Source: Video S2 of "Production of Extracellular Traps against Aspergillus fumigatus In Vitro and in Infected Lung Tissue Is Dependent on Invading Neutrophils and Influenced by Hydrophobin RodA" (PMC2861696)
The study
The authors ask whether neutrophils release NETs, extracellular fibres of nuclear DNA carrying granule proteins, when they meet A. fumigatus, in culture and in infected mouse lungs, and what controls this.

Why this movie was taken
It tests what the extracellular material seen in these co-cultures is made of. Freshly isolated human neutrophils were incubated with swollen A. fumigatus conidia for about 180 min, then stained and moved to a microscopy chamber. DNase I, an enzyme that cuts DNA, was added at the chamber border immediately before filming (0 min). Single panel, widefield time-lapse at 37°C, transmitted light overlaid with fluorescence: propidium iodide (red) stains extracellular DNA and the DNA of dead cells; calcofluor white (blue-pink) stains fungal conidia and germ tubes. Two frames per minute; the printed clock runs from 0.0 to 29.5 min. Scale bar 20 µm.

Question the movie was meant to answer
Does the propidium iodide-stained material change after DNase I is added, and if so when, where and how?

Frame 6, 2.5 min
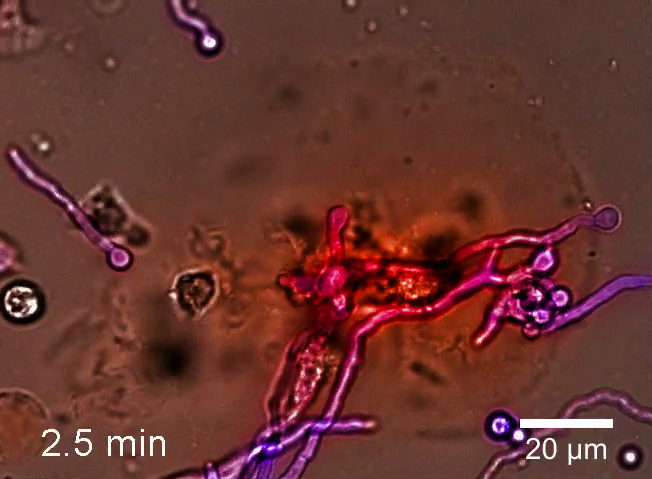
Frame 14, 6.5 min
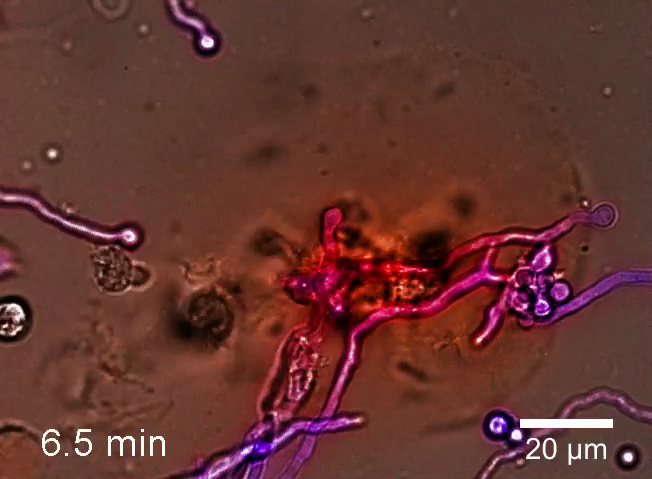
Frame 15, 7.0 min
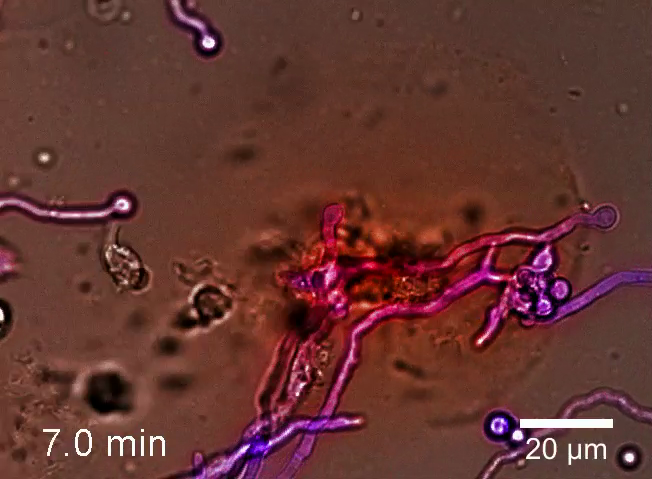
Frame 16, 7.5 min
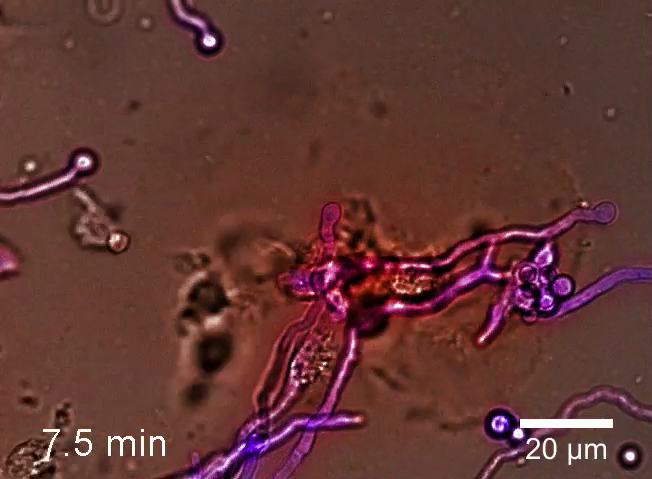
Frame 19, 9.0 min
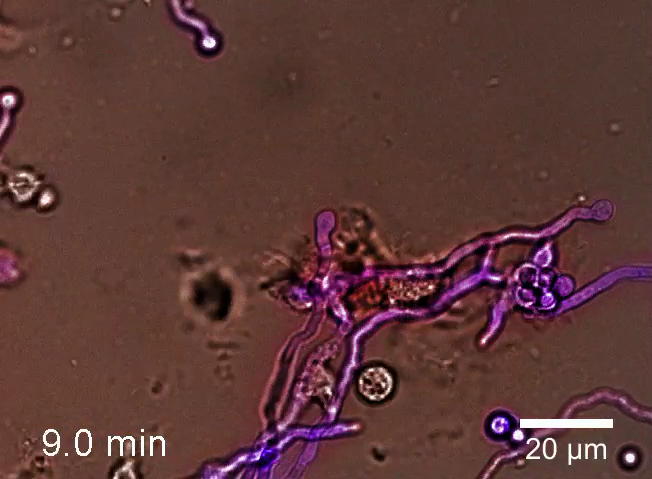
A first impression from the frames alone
Objects tens of micrometres from the bright cloud come loose as it fails, hinting at a DNA mesh wider than the stain shows. Seen: between 6.0 and 7.5 min a faint strand mat breaks up, the germling swings, the rounded cell slides outward and the swollen dead cell leaves, in different directions, as the cloud begins to dim. Small dark bodies suspended around the cloud also vanish or move. Inference: sparse DNA strands too faint to see with propidium iodide may have tethered cells and fungus well outside the visible cloud, so the mechanical reach of a trap could exceed its stained outline. A flow pulse or eddies at that moment is the main alternative.

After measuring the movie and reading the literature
Bystanders drift off as DNA trap dissolves
In one movie, four cells and fungal pieces beside a DNA trap came loose as an enzyme dissolved it, but faint DNA stain already reached the two that could be tested and free particles show a current starting at the same moment, so a hidden, wider trap is neither needed nor shown.

What is missing comes first. Showing that DNA tethered these objects needs an enzyme-free addition, planned tracers and a better DNA stain. None exists here, and this is one movie.

What is seen: all 4 of 4 named left-hand objects leave as the cloud fails. The germling's conidium travels about 22 µm in frames 13-16, a mat patch shifts about 5 µm and the mat fragments, the round cell slides out, and the dead cell leaves, this last by eye only. Of six dark bodies hanging around the core, four shift right 4.5-5.7 µm and two go left. Three of five landmarks hold within 1.5 px, so this is not stage drift.

The proposed cause, DNA too sparse to stain, is not supported. At the 2 objects that could be tested, stain is present: enzyme-sensitive red is 18 units at the mat against an SD of 1.0, and falls from 52 to 32 at the germling. Haze from the core is not excluded; the excess on the mat's side survives every core edge tried, while the excess due west does not. Fig 3C's arrowheads mark no left or lower-left limit, and Fig 1C shows stained veils spanning many germlings.

There is also a current. Two of 2 free particles followed on the left ran left as the objects left; one had wandered slightly right for seven steps, then stepped left three times (p=0.017, break chosen afterwards). The culture had just been pipetted into the chamber, so little may have been firmly attached. The current is not a full account: the germling rose about 95 px while the nearby particle did not, but its attached neutrophil may have pulled it.

Tests of coupling were mixed. The germling's jitter follows the debris curl and mat, but its best match of 36 is a body across the core (r=0.87, familywise p=0.014), and it ignores the suspended bodies as a group. That could be one connected gel or shared flow. Movement clearly precedes local stain loss only in the upper halo; elsewhere they start within about a minute or so.

My reading, 55%: thin stained DNA loosened while current and cells moved what lay in it. Cause is untested. DNase release of cargo from NETs is known (PMC13405748, PMC5293257). What remains new is only a filmed example, so interest is low.

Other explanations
1. Flow pulse or eddies alone, bringing the enzyme and moving barely attached objects (30%). For: 2 of 2 left-hand free particles run left as the objects leave; Methods say the co-culture was grown in a 96-well plate, pipetted into the chamber, and 10 µl DNase added at its border immediately before filming, so the objects may never have been firmly attached. Against: the germling rises about 95 px while the nearby particle stays at y 153-167; the mat breaks up rather than shifting whole; opposite directions need eddies or height shear. Upper-right particles gave no settled direction.
2. Germling pulled by its own neutrophil (this object only; overlaps with the others, perhaps 40% for it). For: a shape-changing neutrophil stays linked by a stalk and leaves with it; the paper's Video S10 legend reports neutrophils transporting hyphae. Against: same timing as objects that cannot crawl; the conidium leads and the cell trails.
3. DNA mesh wider than propidium iodide shows, as proposed (about 8%). For: some pre-failure co-motion. Against: stain is detected at the 2 testable objects. Untested beneath the round and dead cells.
4. Stage drift, focus change or splicing (<3%). Against: 3 of 5 landmarks within 1.5 px; regular clock.

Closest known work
Nearest: PMC13405748 (opened in passages), DNase frees sperm trapped by NETs: same release of cargo, other cargo, no comparison with stain outline. And PMC5293257 (opened in passages), DNase on NET coats strongly lowers cell adhesion: same holding role, plate counts, no movie.
Left as new: only a filmed example with several bystanders moving at different distances, cause untested.
Others, all opened in passages: PMC2861696 (source), same movie, DNA loss only. PMC5298345, DNase breaks up NET-rich urine aggregates in bulk. PMC9959986, time-lapse of nuclease on artificial chromatin meshes, hourly, fading and detachment, no bystanders in passages read. PMC7619443, NET time-lapse with DNase, periphery-to-centre dissociation, no bystanders in passages read. PMC9800590, NETs raise viscosity at low shear. PMC4389265, DNase leaves histones on vessel walls. PMC4022649, DNase dissolves sputum mesh while cells persist.
Six searches gave no paper on mechanical reach beyond the dye outline.

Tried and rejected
- Germling jitter against suspended bodies as a group: none (r=0.18 x, 0.11 y), although those bodies match each other in y (r=0.67-0.94).
- Neighbour-specific coupling: dropped, since the best of 36 comparisons lies on the far side of the core.
- 'Motion precedes stain loss everywhere': dropped; right halo falls at frame 12.
- 'All upper bodies move together': narrowed to 4 of 6.
- Westward excess as proof against blur: weakened; depends on core edge except WSW.
- Tracking of the dead cell, and of the round cell after frame 9, failed; the round cell was remeasured by its dark rim.
- Upper-right free particles: ambiguous.
- Frame-difference burst at frames 14-18 is not unique; frames 46-48 are similar, and core and hyphae still shift at frames 36-38 after DNA loss.
- Video S1 gives no DNase control.

